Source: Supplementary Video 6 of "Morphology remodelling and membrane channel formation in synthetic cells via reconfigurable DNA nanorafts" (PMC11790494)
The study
The authors build cell-free synthetic cells from giant unilamellar lipid vesicles (GUVs, DOPC), membrane-bound DNA origami rafts and the bacterial pore protein OmpF (pore about 1.1 nm, too small for GFP). DNA strands switch the rafts: unlocking strands turn square rafts into elongated ones (e-DRs), and locking strands turn these back into squares (R-s-DRs). They test how raft shape affects vesicle shape and cargo passage across the membrane.

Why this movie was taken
It compares two conditions by photobleaching the GFP inside a vesicle. Left (a): locking strands added, labelled Stage V (R-s-DRs). Right (b): no locking strands, labelled Stage IV (e-DRs). Each has a confocal view of one GUV above a graph of fluorescence intensity (a.u.) against time; the two graphs have different intensity scales. Green is presumably GFP, the probe in the solution; the dye giving the yellow-red rim is not stated for this movie. The first point is before time 0 (broken axis). A printed clock ends at 20.57 min. Scale bars 5 µm.

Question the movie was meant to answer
How does the GFP signal inside the vesicle behave after photobleaching, and does it differ between the two conditions?

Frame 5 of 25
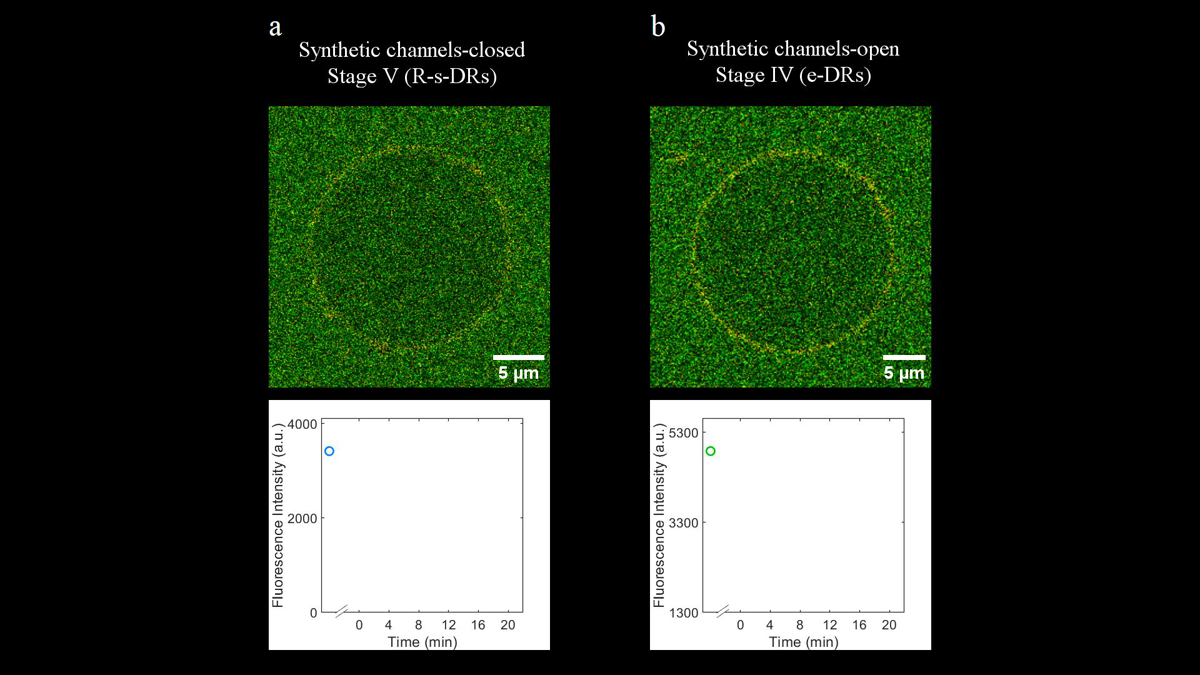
Each synthetic cell here is a DOPC vesicle bathed in GFP, with DNA origami rafts bound to its membrane. A bare lipid bilayer blocks a folded protein like GFP, a barrel of roughly 2.4 by 4 nm, and OmpF's 1.1 nm pore is too narrow for it, so GFP can cross only through a larger opening. The authors' labels propose that elongated rafts hold such channels open and that locking strands, by returning the rafts to squares, close them.

The test is to bleach the GFP inside and see whether the lumen refills. GFP should mix across a vesicle this size within seconds, so a recovery over minutes would report passage of fresh GFP through the membrane, provided bleached GFP does not switch back on by itself, which some of it can do (PMC4169462). The locked vesicle serves as the control for that.

Both vesicles are now unbleached, round and bounded by a continuous membrane. Both lumens already hold GFP, about 10% dimmer than the bath, and each graph has only its pre-bleach point, about 3,400 for locked rafts and 4,900 for elongated ones. The locked vesicle's GFP probably entered before locking: in the authors' influx movie a vesicle of similar size stayed nearly black in a GFP bath for over 100 min before filling. The elongated-raft vesicle is larger, about 24 against 20 µm across, which would by itself slow its refilling.

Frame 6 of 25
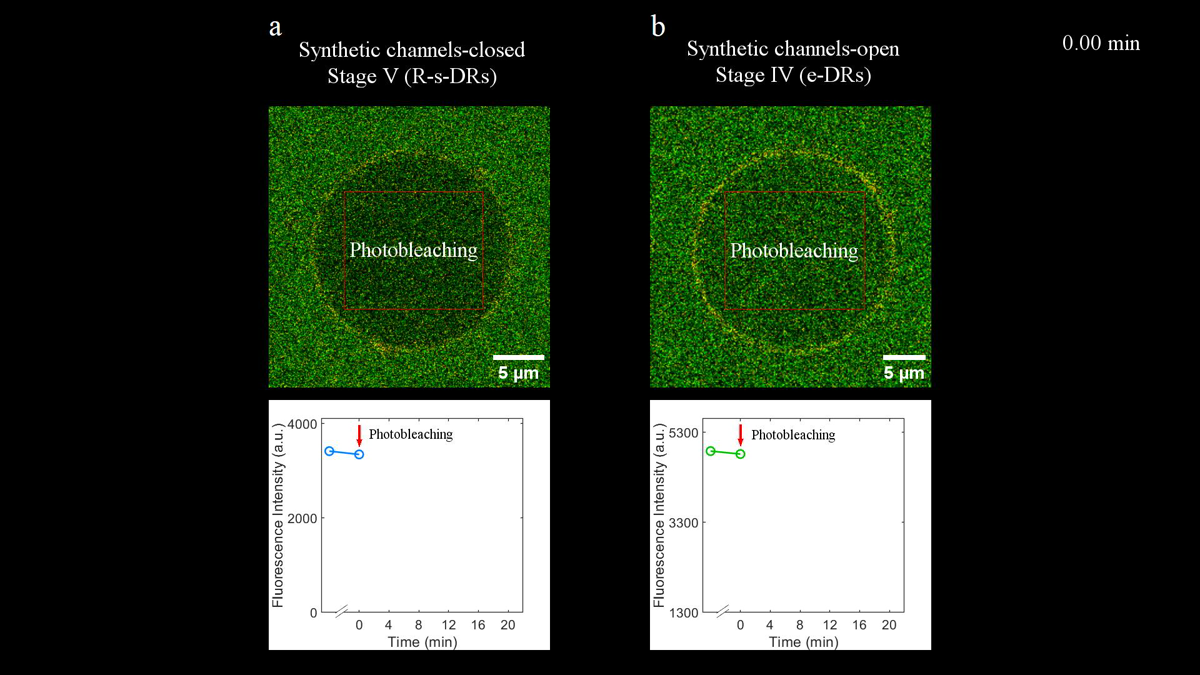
The bleaching laser is now destroying GFP inside both vesicles. In the locked-raft vesicle the lumen has lost about a quarter of its brightness, and the loss is as deep between box and membrane as inside the targeted box, while the bath just outside keeps its brightness. GFP is therefore probably mixing freely through the lumen, carrying bleached molecules out of the box, while the membrane keeps that pool largely separate from the bath over this short time.

The elongated-raft lumen darkens much less, by about 6%, again evenly inside and outside the box. Its larger volume, different bleaching efficiency or an earlier moment in the bleach could explain that. GFP entry is a weak explanation at this speed, so the difference is not yet evidence of open channels.

The plotted signals barely fall, to about 3,350 and 4,820, which does not match the darkening seen in the locked vesicle. The time-zero points probably stand for the state just before bleaching, so they should not be read as resistance to it. Both membranes stay round and continuous, with no sign of laser damage.

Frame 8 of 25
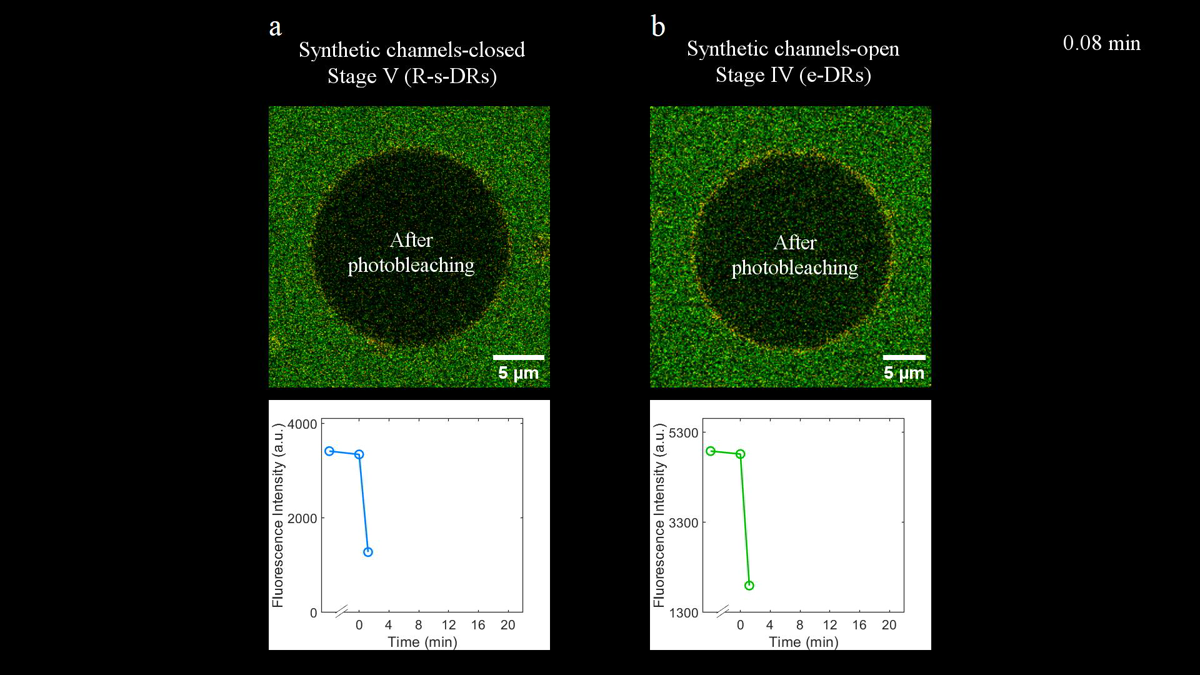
Bleaching has left both vesicles with a lumen full of mostly dark GFP. In each, the loss runs evenly out to the membrane, well beyond the targeted box, while the bath stays bright. This supports rapid mixing of GFP inside the vesicle and a membrane that keeps lumen and bath apart over these seconds.

The plotted lumen signal falls to about 1,280 with locked rafts and 1,900 with elongated ones, a loss of roughly 60% in each. Against its own bath, though, the elongated-raft lumen is left somewhat brighter, at about 40% of bath brightness beside 30% in the locked vesicle. Slower or incomplete bleaching of the larger vesicle probably explains this better than GFP entry within 5 s. The remaining signal may be surviving GFP, out-of-focus bath light or detector background.

A dark lumen does not show that the elongated-raft channels are closed: the clock reads only 0.08 min (the point is plotted near 1 min), and sparse nanoscale channels would probably need minutes to refill this volume. Both membranes remain round and continuous, and both vesicles now face a steep inward gradient of fluorescent GFP.

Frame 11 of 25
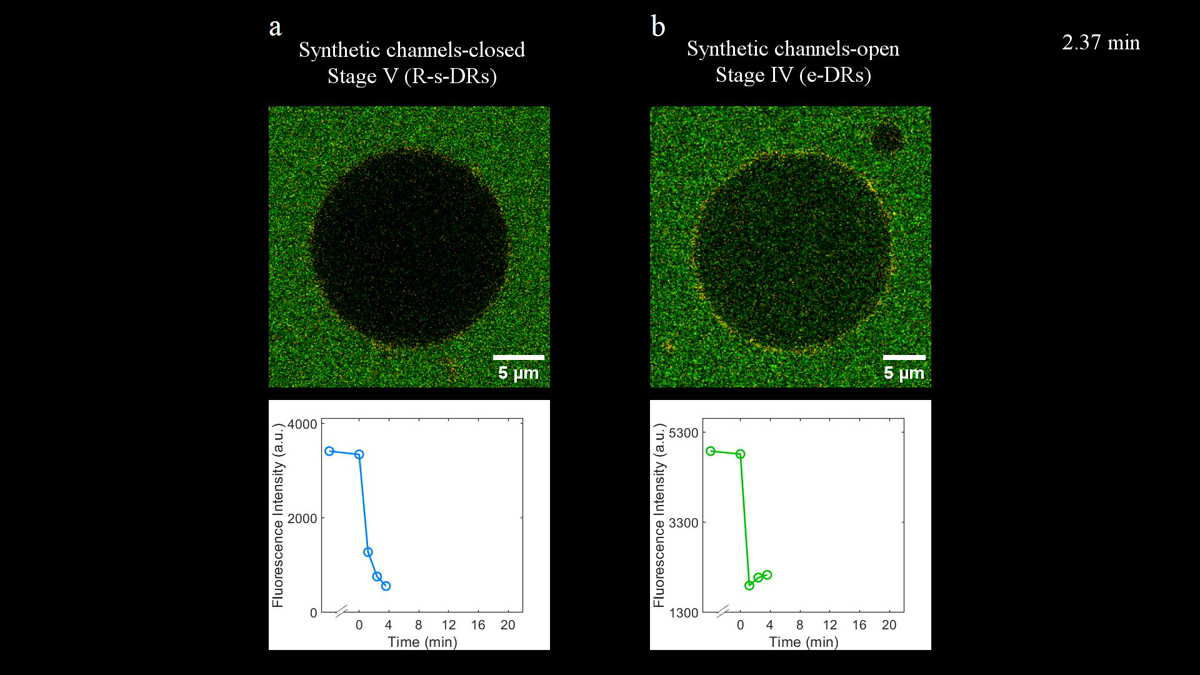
The two membranes now begin to differ: the elongated-raft vesicle regains fluorescent GFP, while the locked-raft vesicle keeps losing it. The elongated-raft lumen rises from about 1,900 to 2,140 in 2.3 min, roughly 8% of the bleached signal, and brightens evenly rather than from one edge. That fits slow passage through the membrane followed by fast mixing inside, although the rise is still small.

The locked lumen falls to about 760, then 560. Exchange with its brighter bath could only raise the signal, so repeated imaging is probably bleaching a trapped pool that is not replenished. Both baths support this: they have dimmed by about 6% since before bleaching, across the whole field, as they would if scanning were bleaching GFP everywhere. Most of the locked lumen's earlier residual signal was therefore surviving GFP, with stray light and background contributing 560 at most. If the same scanning bleaches GFP in the elongated-raft vesicle, its true influx is underestimated.

A small dark vesicle, about 4 µm across, has drifted in beside the elongated-raft vesicle. It may lack open channels, though its bleaching history is unknown.

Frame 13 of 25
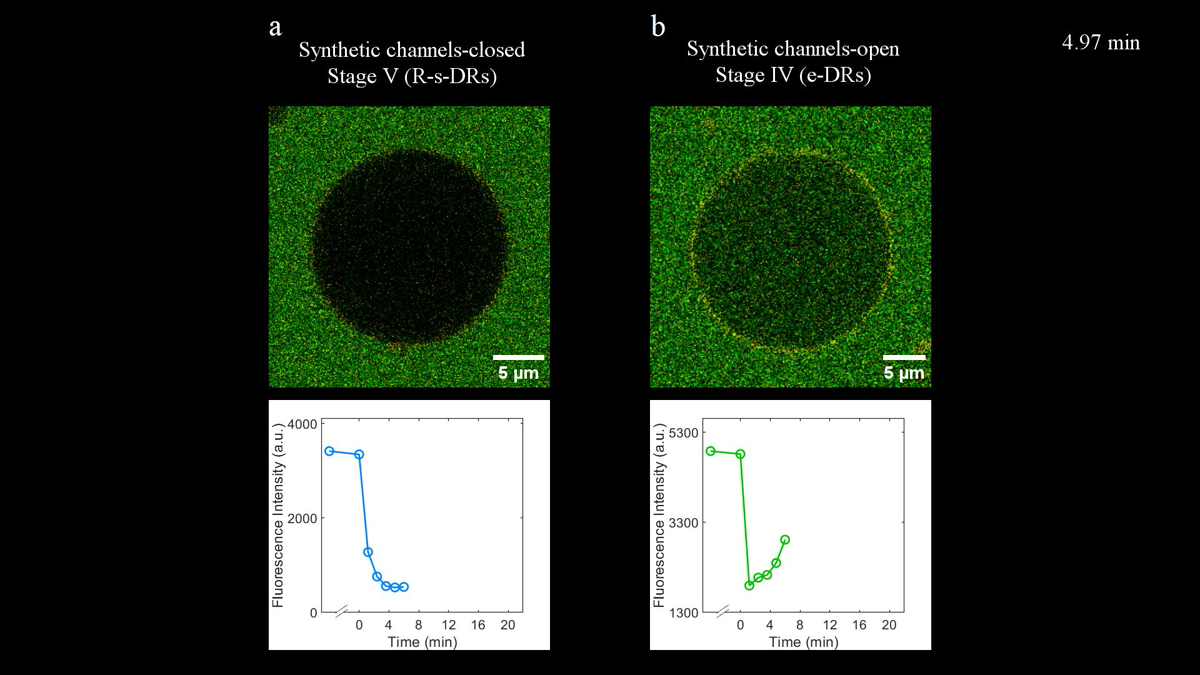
The elongated-raft vesicle keeps taking up fluorescent GFP, while the locked-raft vesicle stays shut. With elongated rafts, the lumen signal climbs from about 2,140 to 2,920, bringing recovery to roughly 34% of the bleached signal. The lumen brightens evenly yet stays dimmer than the bath, and the membrane remains round and continuous. That fits entry through small, sparse openings better than a gross tear, which would probably equalise much faster.

Refilling is speeding up, with the last two steps about 270 and 520. A fixed set of channels should instead pass GFP fastest at first, when the gradient is steepest. The speed-up comes as both baths brighten again, by some 6–8% since 2.37 min, and as the locked lumen stops falling. An end to heavy scan bleaching, or another imaging change shared by both recordings, is therefore the likeliest cause; more channels opening is possible but would not explain the baths.

The locked lumen levels off near 530, despite its bright bath. The surviving GFP is probably nearly exhausted, leaving mostly background, although a tiny leak balanced by bleaching would look the same. Its bleached GFP shows no sign of switching back on, so that effect is unlikely to explain the other vesicle's recovery.

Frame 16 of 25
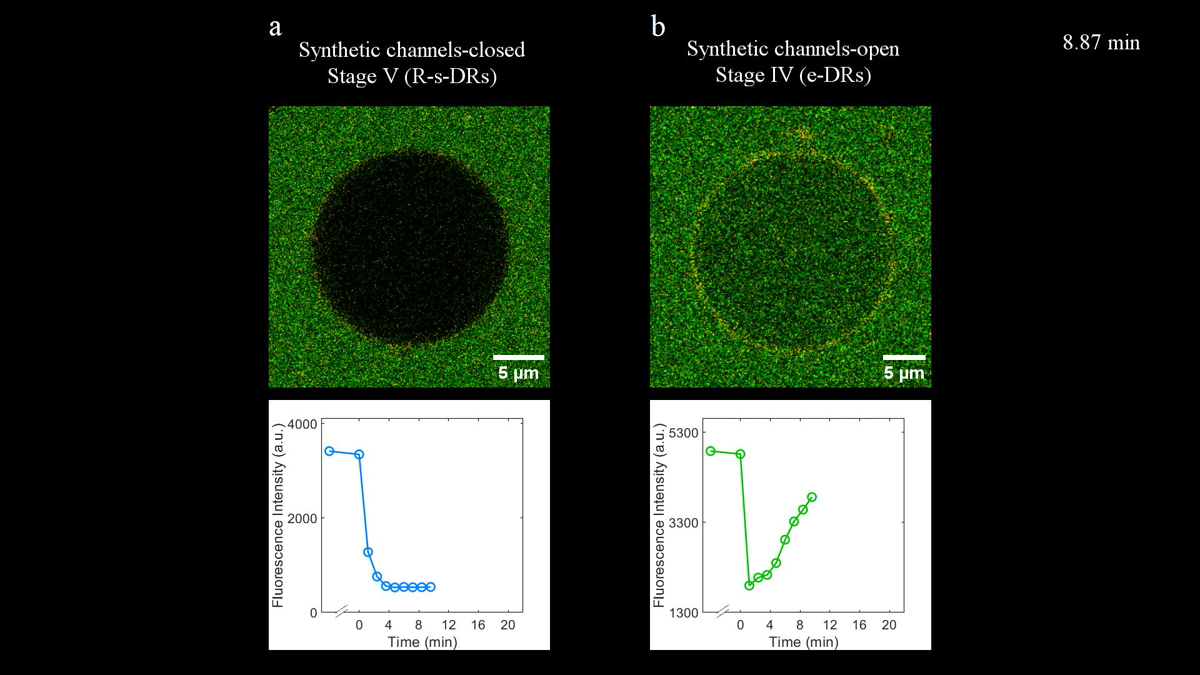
The elongated-raft vesicle keeps refilling, but influx is now slowing as its gradient runs down. The lumen signal rises from about 2,920 to 3,870 in 3.9 min, or roughly 66% recovery, in successive steps near 400, 270 and 280. That is what a roughly constant set of openings would give as inside approaches outside. The earlier acceleration was therefore transient, as expected if early bleaching had been hiding influx rather than channels opening one after another.

The gap to the pre-bleach level has halved in about 4 min. GFP needs only seconds to mix across the lumen, so crossing the membrane is the limiting step. The membrane stays round and continuous, again favouring small openings over a tear.

The locked-raft vesicle stays flat near 530. Being smaller, it should refill faster at equal channel density, so vesicle size cannot explain the difference. Locking has probably left few or no GFP-sized openings, though this is one vesicle per condition.

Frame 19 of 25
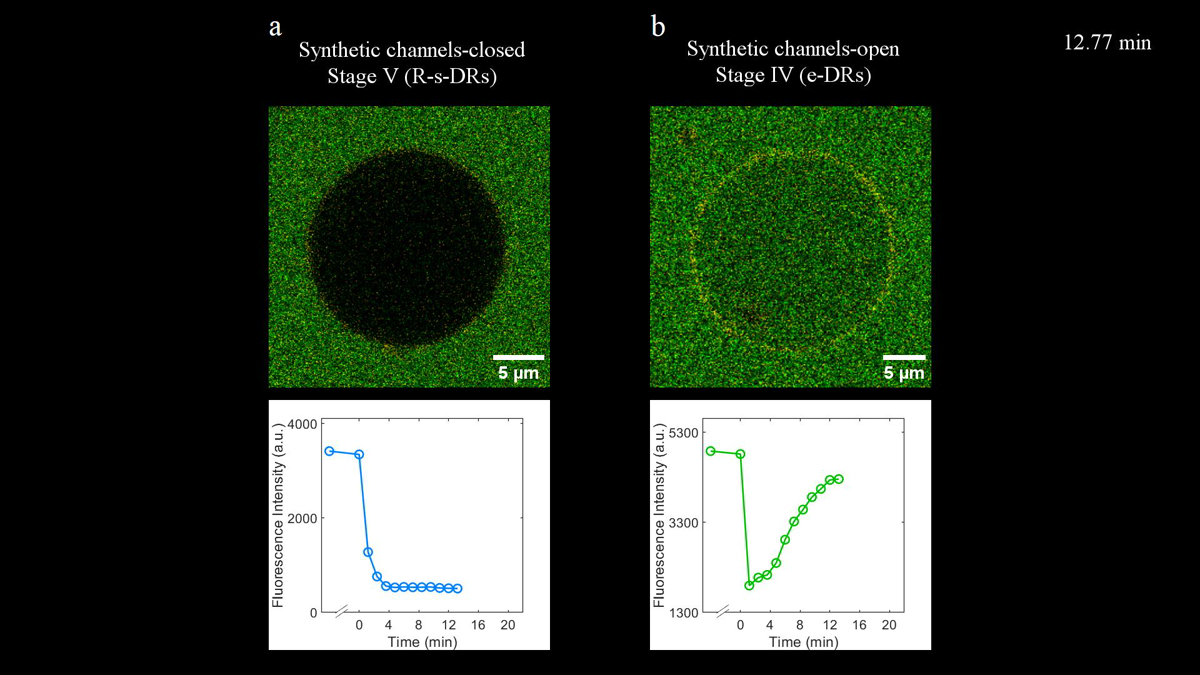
The elongated-raft vesicle is nearing equilibrium with its bath, so net entry of fluorescent GFP is dwindling. Its lumen rises from about 3,870 to 4,270, roughly 79% recovery, in steps near 180, 200 and then only 20. The fading lumen-bath contrast, from about 80% to 88% of bath brightness, fits a shrinking gradient, but one small step could be measurement scatter. A faint dark patch, roughly 2 µm across, now lies over or inside the lumen; it is too small to account for the missing rise. If the signal does plateau below its starting level of about 4,900, imaging loss balancing influx could explain it, as could some openings closing. The membrane stays round and continuous, so the vesicle has refilled without visible rupture.

The locked-raft lumen stays near 510–530 beside a bright bath, so GFP still shows no detectable entry.

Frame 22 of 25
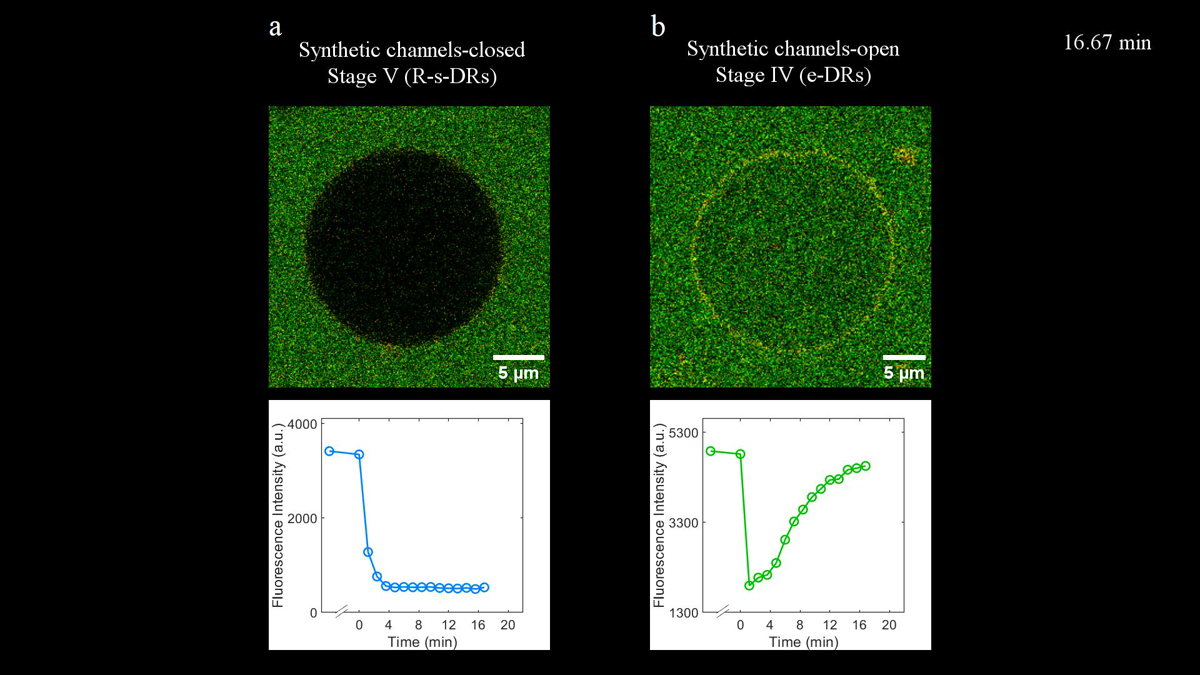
The elongated-raft vesicle is still gaining GFP, and its openings probably remain in use. The lumen rises from about 4,270 to 4,560, roughly 89% recovery, in steps near 200, 40 and 60. The preceding near-stall was therefore not a plateau: the signal returned at once to its earlier trend, which fits measurement scatter better than closing channels.

Measured against the pre-bleach level, the remaining gap has roughly halved again in 3.9 min. It has shrunk by a similar fraction per unit time since the mid-recovery, as expected for passive diffusion through a fairly constant set of openings. For a vesicle this size that is a GFP permeability of around 0.01 µm/s, a rough estimate but far above that of a bare bilayer. The true endpoint could be higher, since the lumen began dimmer than the bath.

The locked-raft lumen stays near 500–530 against a bright bath. Its intact, sealed membrane still shows no detectable GFP entry.

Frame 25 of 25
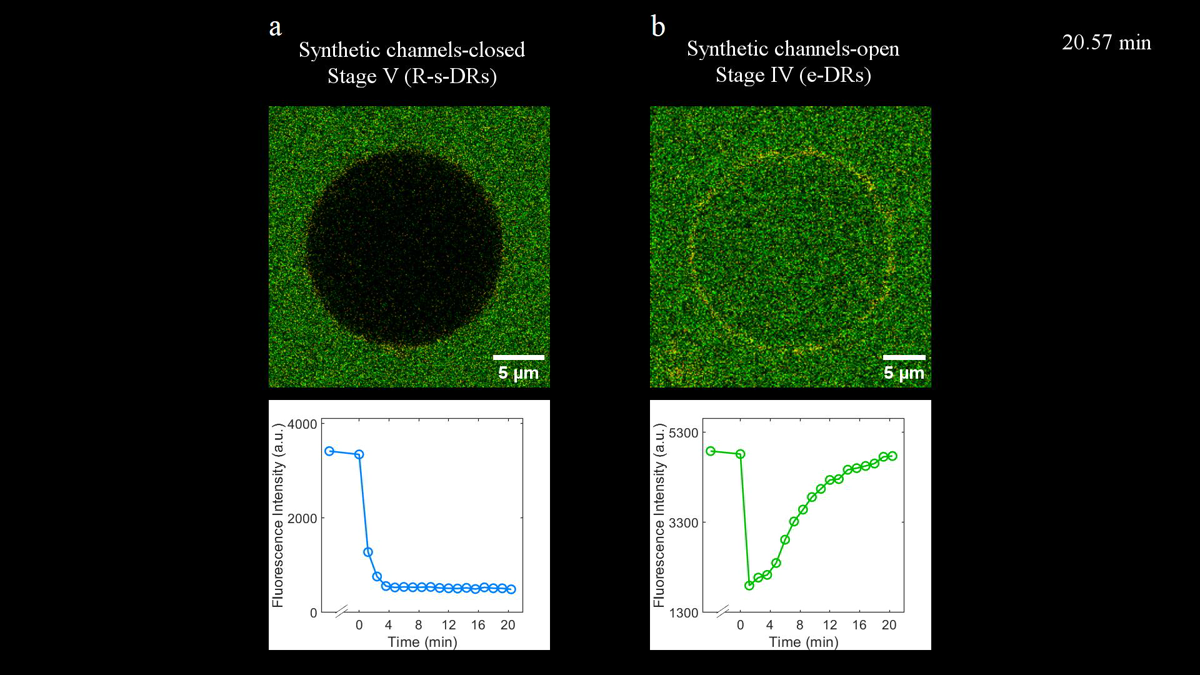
The elongated-raft vesicle has almost fully exchanged its bleached GFP for fluorescent GFP, and the locked-raft vesicle still has not. With elongated rafts, the lumen rises from about 4,560 to 4,780, roughly 96% recovery, in uneven steps near 60, 140 and 20. Inside a round, continuous membrane the lumen now reaches about 97% of bath brightness, closer than the 91% before bleaching, so inside and outside are essentially balanced and no large trapped fraction of bleached GFP is needed to explain the last few percent.

Openings that let fluorescent GFP diffuse in should let bleached GFP out as well, so total protein may have changed little; dark GFP itself cannot be seen here.

The locked lumen stays near 490–530. Since stray light and background account for no more than that, most of its starting 3,400 was real GFP, which probably entered before locking; encapsulation is another route, though a vesicle in the authors' influx movie began without GFP. That fits openings that once existed and then closed, but the movie shows only the sealed state, in one vesicle per condition, and does not resolve the channels or raft shapes.

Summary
Each synthetic cell is a DOPC vesicle in a GFP bath, with DNA rafts meant to gate GFP-sized openings. Before bleaching, both lumens contained GFP (about 3,400 with locked rafts, 4,900 with elongated rafts), each about 10% dimmer than its bath. Bleaching darkened each lumen out to its membrane, leaving about 1,280 and 1,900 at 0.08 min, while the bath stayed bright.

The elongated-raft vesicle then refilled evenly: slowly until about 2.4 min, fastest around 4–6 min, then ever more slowly. It passed half recovery near 6.6 min and reached about 2,920 at 4.97 min, 4,270 at 12.77 min and 4,780 at 20.57 min, roughly 96% of its starting signal and about 97% of bath brightness. This fits fluorescent GFP diffusing in through small openings, and probably bleached GFP leaving, until inside and outside balanced.

The locked-raft lumen instead fell to about 560 within 2.4 min and stayed near 490–530, beside a bright bath. Both membranes stayed round and continuous, so refilling needed no visible rupture.

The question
The GFP signal behaves differently in the two conditions, and for these two vesicles the answer is clear. Frame 8 shows both strongly bleached, by about 60% on the graphs, although the elongated-raft lumen is left somewhat brighter relative to its bath. By frame 13 the elongated-raft vesicle is refilling while the locked one stays dark, and frames 19 and 25 show near-complete recovery against none. The locked vesicle is smaller, so size cannot explain its failure to refill, and its flat trace makes it unlikely that bleached GFP switching back on explains the other's recovery.

The movie only partly answers why. It supports the authors' view that elongated rafts keep GFP-permeable channels open and locking closes them, but it shows one vesicle per condition, no vesicle before and after locking, and neither channels nor raft shapes.

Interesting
1. The slow start of refilling coincides with the locked vesicle's continuing loss and with a dimming of both baths by about 6%, which ends in both after 2.4 min. A shared cause, probably scan bleaching, may hide early influx; gradual channel opening is less likely. In the authors' influx movie, where no bleach was applied, GFP entry shows no such slow start. Confidence is fairly high that the cause is shared, lower that it is bleaching. Varying the scan rate and bleach dose would separate these.

2. The locked vesicle held real GFP before bleaching, since its signal later fell about sevenfold. Its membrane may once have been open and then sealed with cargo inside. The influx movie supports this, because that vesicle stayed nearly free of GFP for over 100 min and then filled from the bath, but encapsulation is not excluded here. Adding GFP only after locking, and following one vesicle through unlocking and relocking, would test it.

3. The refilling rate implies a permeability near 0.01 µm/s. The vesicle in the influx movie, about 25 µm across, half filled in a similar time, about 4 min, so the two may carry similar total opening. If openings were about 10 nm wide, tens to hundreds per vesicle might suffice. Confidence is low, as their width and length are unknown. Sized dextrans and vesicles with different raft densities would constrain both number and width.

